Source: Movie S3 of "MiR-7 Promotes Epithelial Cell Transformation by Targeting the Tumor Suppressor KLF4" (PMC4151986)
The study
The authors stably overexpress the microRNA miR-7, alone or together with the transcription factor KLF4, in human epithelial cell lines (HaCaT skin keratinocytes and A549 lung adenocarcinoma cells), and test proliferation, migration and growth as tumours.

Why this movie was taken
It is one of a set of scratch-wound recordings comparing HaCaT clones carrying empty vector (pcDNA), miR-7, or miR-7 plus KLF4. This one is a miR-7+KLF4 clone. Cells were grown to full confluence in a dish and the layer was scratched with a plastic pipette tip. Single greyscale panel, apparently transmitted light, on a Nikon TE300 inverted microscope; no fluorescent marker is described for this movie. The cell-free band crossing the field is the scratch. Frame interval, total duration and scale are not stated and no clock is printed; the matching still-image assay ran from 0 to 48 h. Many of the file's frames are repeats.

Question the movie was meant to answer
How do the cell layer and the scratched gap change over time in cells overexpressing both miR-7 and KLF4?

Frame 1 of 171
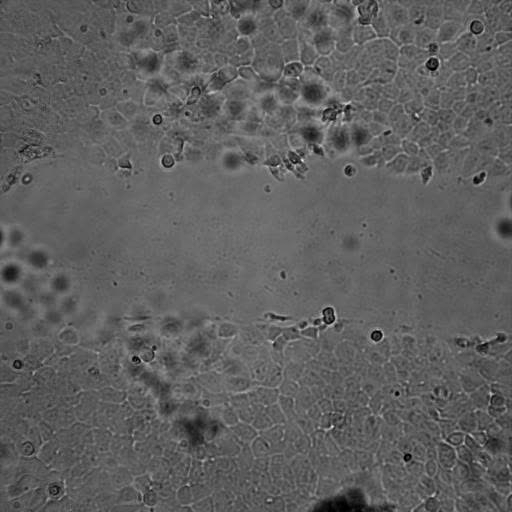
This is a confluent sheet of HaCaT keratinocytes, an immortalised human skin line, just cut by a pipette tip. In such sheets, adherens junctions and desmosomes couple neighbours, while integrins hold each cell to the substrate. A scratch removes contact on one side and injures edge cells. In other scratched HaCaT layers, resting calcium rises in cells beside the cut (PMC3640006), and leader cells with raised Rac1 and PI3K activity protrude into the open space and pull followers through their junctions (PMC6764804); division can add cells more slowly. This clone probes how that response runs when miR-7 is raised together with KLF4. In prostate cancer cells miR-7 represses KLF4 directly through its 3′ untranslated region (PMC4695167), and in keratinocytes extra KLF4 promotes differentiation while its loss raises cell-cycle genes (PMC7081327). KLF4 is therefore probably added back to test whether it offsets miR-7's effect, which one clone cannot settle without its controls.

The sheet now appears freshly wounded and not yet migrating. Behind both margins, cells remain packed as a polygonal mosaic with refractile borders, so cohesion survived. The margins are ragged, with shrivelled, torn cells and fragments but no clear broad lamellipodia, although thin ones could escape this low contrast. The gap holds no spread cells. Compact round cells, some probably dead or detached, and blurred bodies above the focal plane are probably cells dislodged by the tip.

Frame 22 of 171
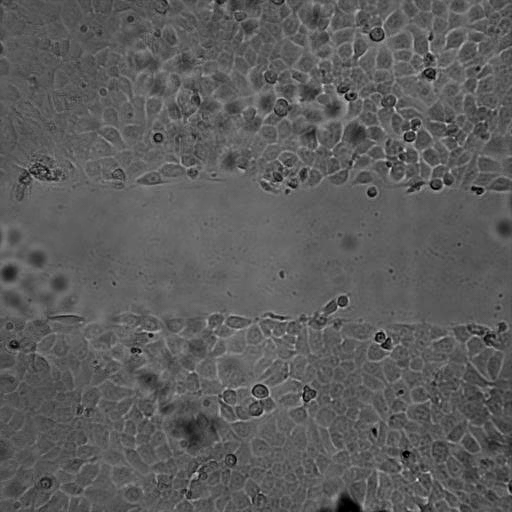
The sheet has begun repairing itself, and most of the ground comes from the upper margin. Edge cells fill the torn notches and both margins become smoother; the upper front advances at least twice as far as the lower one, and the gap loses about a seventh of its starting width. The front cells stay mostly joined to their neighbours, with no broad lamellipodia visible, so this early advance looks more like the sheet relaxing and refilling its torn edge than cells crawling out singly. Several lie stretched along the margin, which would fit tension in a shared actomyosin cable, though actin is not labelled and cells squeezed along the edge could look the same.

Some rounded edge cells are clearly alive. One on the upper margin flattens within a few frames into a spindle lying along the wound, probably re-forming integrin adhesions. On the lower margin a round body jutting into the gap pinches and lengthens into two joined cells, one elongated and one still round, which fits cytokinesis, although it already looks double at the start.

Behind the front, outlines become more refractile and cells more domed, especially in the upper sheet. This suggests raised contractility or crowding, although a focus shift could contribute. New smooth, round cells appear within the layer, some probably in mitosis and others dying. Without the control clones, this advance cannot be assigned to miR-7 or KLF4.

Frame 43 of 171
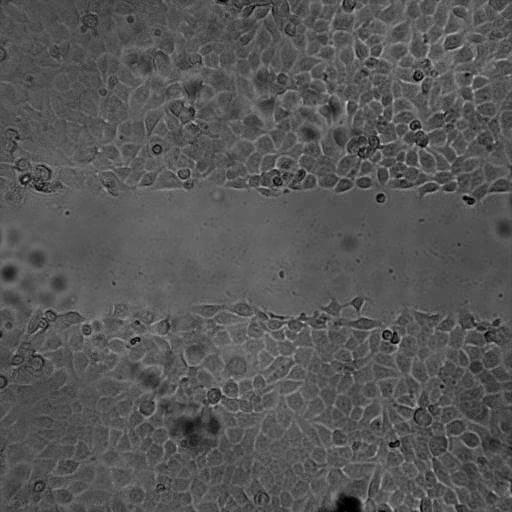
The wound edge is moving from re-forming into active but patchy crawling. The two fronts now advance by about the same amount, but they do so differently: individual protrusion is clearer in the lower sheet. Its edge cells flatten and send short, pointed protrusions onto the bare substrate. The clearest case is the pair that jutted from this margin: the round partner flattens, and both become angular, spiky cells still touching the front. That round body was therefore a living cell, possibly a reattaching or recently divided one. Such spreading probably needs new integrin adhesions and actin-driven protrusion, though neither is labelled.

The upper front moves as a smooth line. Most of its edge cells stay compact and lens-shaped along the margin, with a few pointed protrusions late in the interval, so a contractile edge could be smoothing this front, but it is not stopping it. The gap narrows by roughly a tenth and both fronts stay cohesive.

Behind the edges, some round cells disappear into the layer while others appear, which fits mitotic rounding. A lumpy cluster growing in the upper sheet looks more like dying or extruding cells, but neither fate is proven.

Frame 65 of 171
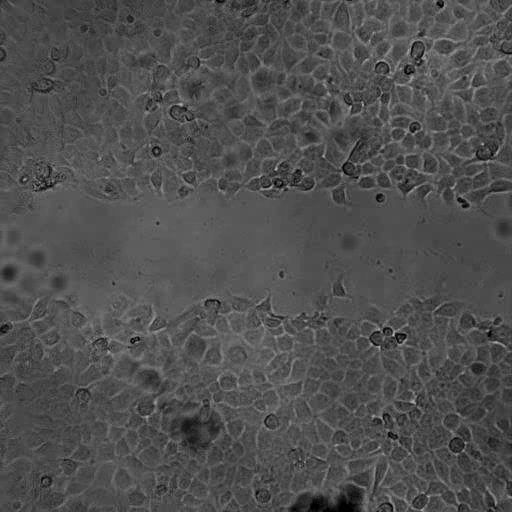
Upper edge cells now protrude singly as well. Cells that lay along the margin turn toward the gap and become wedge-shaped. One narrows to a point, then broadens its leading end on the substrate while its rear stays in the sheet. This weakens the idea that edge tension restrains the upper front, at least locally. Such repolarisation probably shifts actin from a contractile edge to Rac-driven protrusion. Yet the upper front as a whole gains less ground than before, so these wedges have not pulled the line forward with them.

The lower front gains slightly more, mostly as a flattened, joined layer. One of its spiky cells moves ahead, sliding sideways as it goes, and now stands nearly free, though a thin tether could be invisible. The gap remains wide, so most cells still move together.

At the lower margin a cell rounds, becomes a doublet lying along the edge, then loses its roundness, most likely a division followed by spreading. High KLF4 has therefore probably not stopped all cycling here, even at the wound edge. One lumpy upper cluster breaks down into smaller, irregular pieces and largely disappears. That fits dying cells being shed at least as well as respreading. Another cluster persists at the margin.

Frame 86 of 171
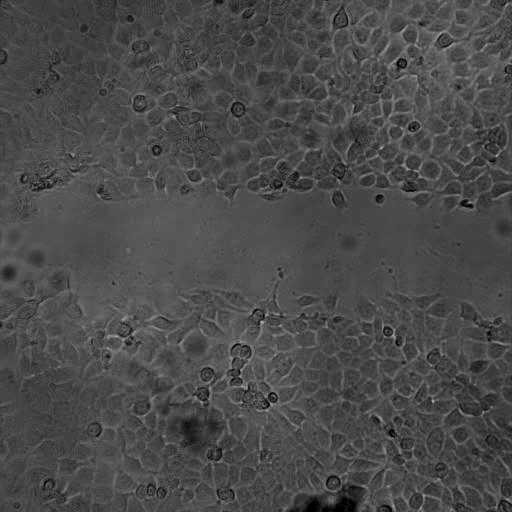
The lower sheet is now both dividing and crawling, while the upper front nearly stalls. Behind the lower margin a broad, flat cell rounds into a large, refractile sphere, elongates, then becomes a joined pair. A neighbour rounds slightly later and also ends as a doublet. This sequence fits mitotic rounding and cytokinesis better than death, so it strengthens the case that raised KLF4 has not blocked cycling here. A lumpy cluster beside them could be blebbing daughters or dying cells.

The lower front creeps forward as a joined layer, most clearly at its left end. One edge cell reaches out with a long, thin process, but its body stays in the front. The spiky cell I called nearly free shows a trailing tail to the sheet, then shortens back as the margin catches up, so it never clearly left. The upper wedge-shaped cell also becomes compact, suggesting that protrusions are reversible and that advance depends on adhesions holding. The gap stays wide.

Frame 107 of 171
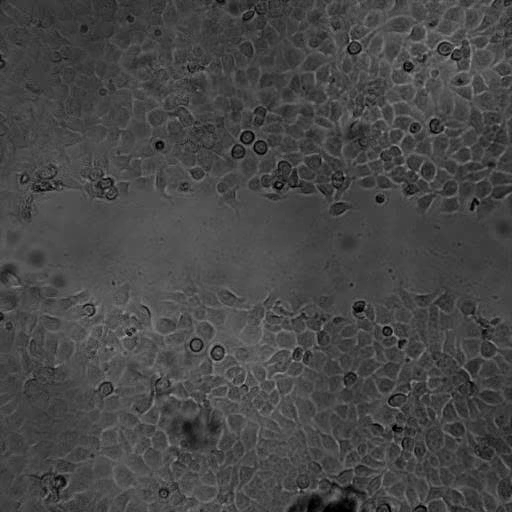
The sheet now divides more visibly than it advances. Behind the lower margin, the earlier doublets lose their refractile outlines and settle into the mosaic, as expected when daughters rebuild adhesions and flatten after cytokinesis. The lumpy cluster beside them stays granular far longer than those doublets took to flatten, sinking only slowly into small vesicle-like bodies. That persistence favours fragments of dying cells over blebbing daughters, though neither fate is labelled. New spheres then appear nearby, and a trio gathers in the upper sheet, so rounding continues on both sides.

Front cells join in. One at the upper margin rounds into a paired body, and one at the lower margin becomes a sphere, then darker and uneven, with its fate unclear. Rounding would temporarily cost a cell its crawling protrusions.

The gap hardly narrows. The long process at the lower front is withdrawn, and the upper wedge-shaped cell edges outward, turning its pointed end sideways along the wound. Local crowding from division is therefore not yet translating into closure, perhaps because edge protrusions do not persist.

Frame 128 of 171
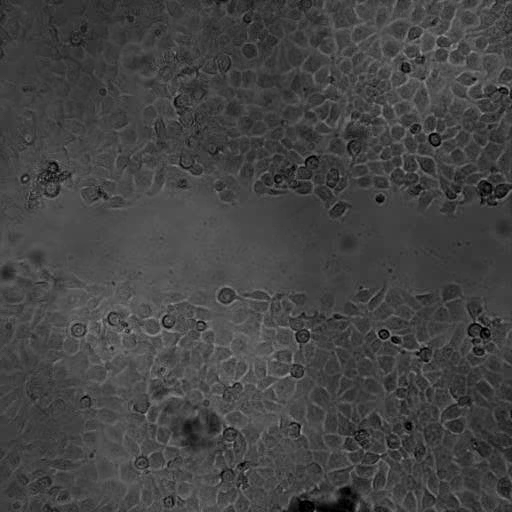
The wound margins keep renewing their cells without gaining much ground, and the gap narrows only slightly. At the lower margin, the dark, uneven sphere I could not place resolves into two joined cells, one behind the other, which flatten side by side into the front and later grow points. It was therefore most likely a cell dividing at the very edge, with its daughters set across the wound margin rather than along it. At the upper margin, the paired body loses its refractile outline, and low, spread cells replace it, one stretched along the edge. Both cases support division at the front, with daughters probably rebuilding integrin adhesions. The upper trio also subsides into the layer, while the two spheres behind the lower margin give way to doublets and fresh round cells, so cycling probably continues despite raised KLF4.

At the lower front, another flattened edge cell becomes a large sphere joined to its neighbour by a thin process. Mitotic rounding with a retained attachment fits best, though its division is not seen and detachment remains possible.

Pointed protrusions appear along this margin but fail to lead a sustained advance, and the upper wedge cell blunts again almost in place. Crawling therefore seems limited by protrusion persistence rather than initiation, with rounding of edge cells perhaps adding to the delay.

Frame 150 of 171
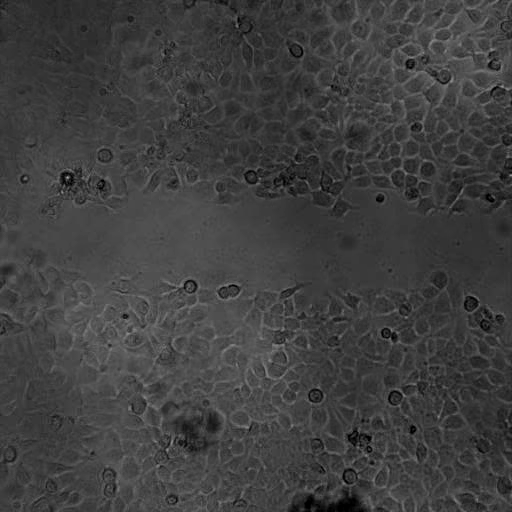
Edge cells in the lower front are dividing right at the wound while the gap narrows only slightly. The sphere I left unresolved stays round, then pinches into a doublet. Its two cells first lie one behind the other, across the margin, and only afterwards swing round to lie along it. This favours mitotic rounding and cytokinesis over detachment, and shows that the final alignment came after cleavage. Its flat neighbour then rounds too, trailing thin threads to the substrate or sheet. These are probably retraction fibres, which in other cells keep mitotic cells anchored and guide daughters as they respread (PMC7614879).

In the upper sheet, one sphere splits into two small bodies that soon flatten into the mosaic, so cycling continues on both sides. Well behind the lower margin, by contrast, a group of granular cells contracts into dense, dark, knobbly clumps that do not flatten. These are most likely dying cells, so loss accompanies division.

Crawling resumes locally. The dark, rounded cells at the far end of the upper margin mostly settle into low, pointed edge cells, and the wedge-shaped cell spreads again, though almost in place. A lower edge cell sends out one long tip, while another farther along rounds up. Protrusion and rounding therefore still alternate in this front, which fits the slow closure, though neither miR-7 nor KLF4 can be credited without controls.

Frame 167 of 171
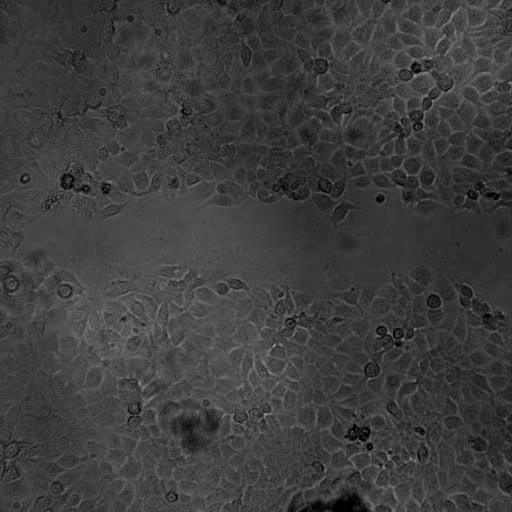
Daughters of edge divisions are now respreading into the front, completing a cycle the earlier notes left open. The doublet lying along the lower margin stays refractile for several more frames, then its cells draw apart: one stretches to a point along the wound while the other is still compact. Its neighbour with trailing threads loses its sphere and is replaced by low, angular cells that reach slightly further into the gap. This strengthens the reading of mitotic rounding with retained anchorage, though that second cell's cleavage is less clear. Edge daughters here take longer to flatten than a doublet behind the front does, perhaps because they have fewer neighbours to spread against.

Division continues behind the fronts: one lower sphere becomes a doublet and flattens, and in the upper sheet a cell rounds up, then becomes two small bodies. Those two daughters form the middle links of a chain of small bodies whose other members are older, dark and compact, so the chain mixes division with probable death or extrusion. A granular cluster appears at its end, and the dense clumps behind the lower margin persist unchanged, which fits dead cells.

The long tip at the lower edge is lost while the upper wedge cell stays pointed but gains little ground. Even so, both fronts creep forward and the gap keeps narrowing at least as fast as in the preceding intervals. Low cells now sit in one far end of the gap, perhaps beginning a bridge. Elsewhere the wound remains open, at roughly half its starting width.

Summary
HaCaT keratinocytes repair a scratch as a sheet: junctions hold neighbours together while edge cells protrude, grip the substrate and draw followers along. Frame 1 shows torn margins and an empty gap. By frame 22 the edges had refilled and smoothed, mostly through the upper front, with edge cells stretched along the margin, possibly under actomyosin tension. By frame 43 cells at the lower front had flattened and sent out pointed protrusions; upper edge cells followed by frame 65. Many protrusions later shortened or withdrew. The upper front then nearly stopped, while the lower one kept creeping as a joined layer.

Cells behind both margins rounded, became doublets and flattened back into the mosaic. Edge cells did the same repeatedly: at the lower margin around frames 52–65, 95–120 and 125–167, and at the upper margin around 95–116. Death probably ran alongside, most clearly where a granular group behind the lower margin condensed into dark clumps that never flattened. The gap fell from its starting width to about 86% at frame 22, 77% at 43, 70% at 65, 58% at 150 and 52% at 167, and cells at one far end nearly bridged it. With no clock, and only about 40 distinct images among 171, real rates cannot be given.

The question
In this miR-7+KLF4 clone, the layer stays cohesive, keeps dividing and closes about half of the wound, which remains open at frame 167. Closure is fastest before frame 65, when torn edges also refill, then slow, with a modest late pick-up. The matching movies give a first comparison. The miR-7 clone starts with a gap nearly twice as wide and closes essentially all of it by about frames 150–167. The pcDNA clone starts with a gap more than twice as wide and closes roughly 60% of it. In distance covered across the file, the miR-7+KLF4 fronts gain about a quarter of what the miR-7 fronts gain and about a third of the pcDNA gain. That is the direction expected if miR-7 speeds repair and added KLF4 holds it back, and miR-7 is known elsewhere to repress KLF4 directly (PMC4695167). It is one movie per clone, with different starting widths, no printed clock or scale, and an assumption that sampling and magnification match, so it is suggestive only. The movie only partly separates crawling from division.

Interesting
First, edge cells appear to divide without leaving the front, and their daughters respread there. The cleavage axis is not consistently along the wound: two lower-edge pairs first lay across the margin (frames 108 and 138), and the second swung to lie along it only afterwards, whereas an earlier pair lay along it from the start (frame 60). Edge tension may therefore align daughters after cleavage rather than orient the spindle. Confidence is moderate for division and low for the cause. Labelled histones and spindle-angle measurements, with and without myosin inhibition, would test this.

Second, protrusions form but often fail to persist (the long process at frame 86, the upper wedge cell). Weak adhesion maturation or short-lived Rac activity could limit advance. KLF4 could contribute by pushing cells toward differentiation, as it does in other keratinocytes (PMC7081327). I am fairly sure of the reversals and unsure of the cause. Paxillin imaging and a Rac biosensor, compared across clones, would help.

Third, granular clusters and small round bodies appear within the layer. The clumps that condense behind the lower margin from about frame 125 are most likely dying cells, while the chain in the upper sheet at frame 167 includes two fresh daughters. Confidence is moderate for death in the first and low for the rest; shed differentiating cells remain possible. Live caspase-3 and histone reporters, with involucrin staining, would separate these.

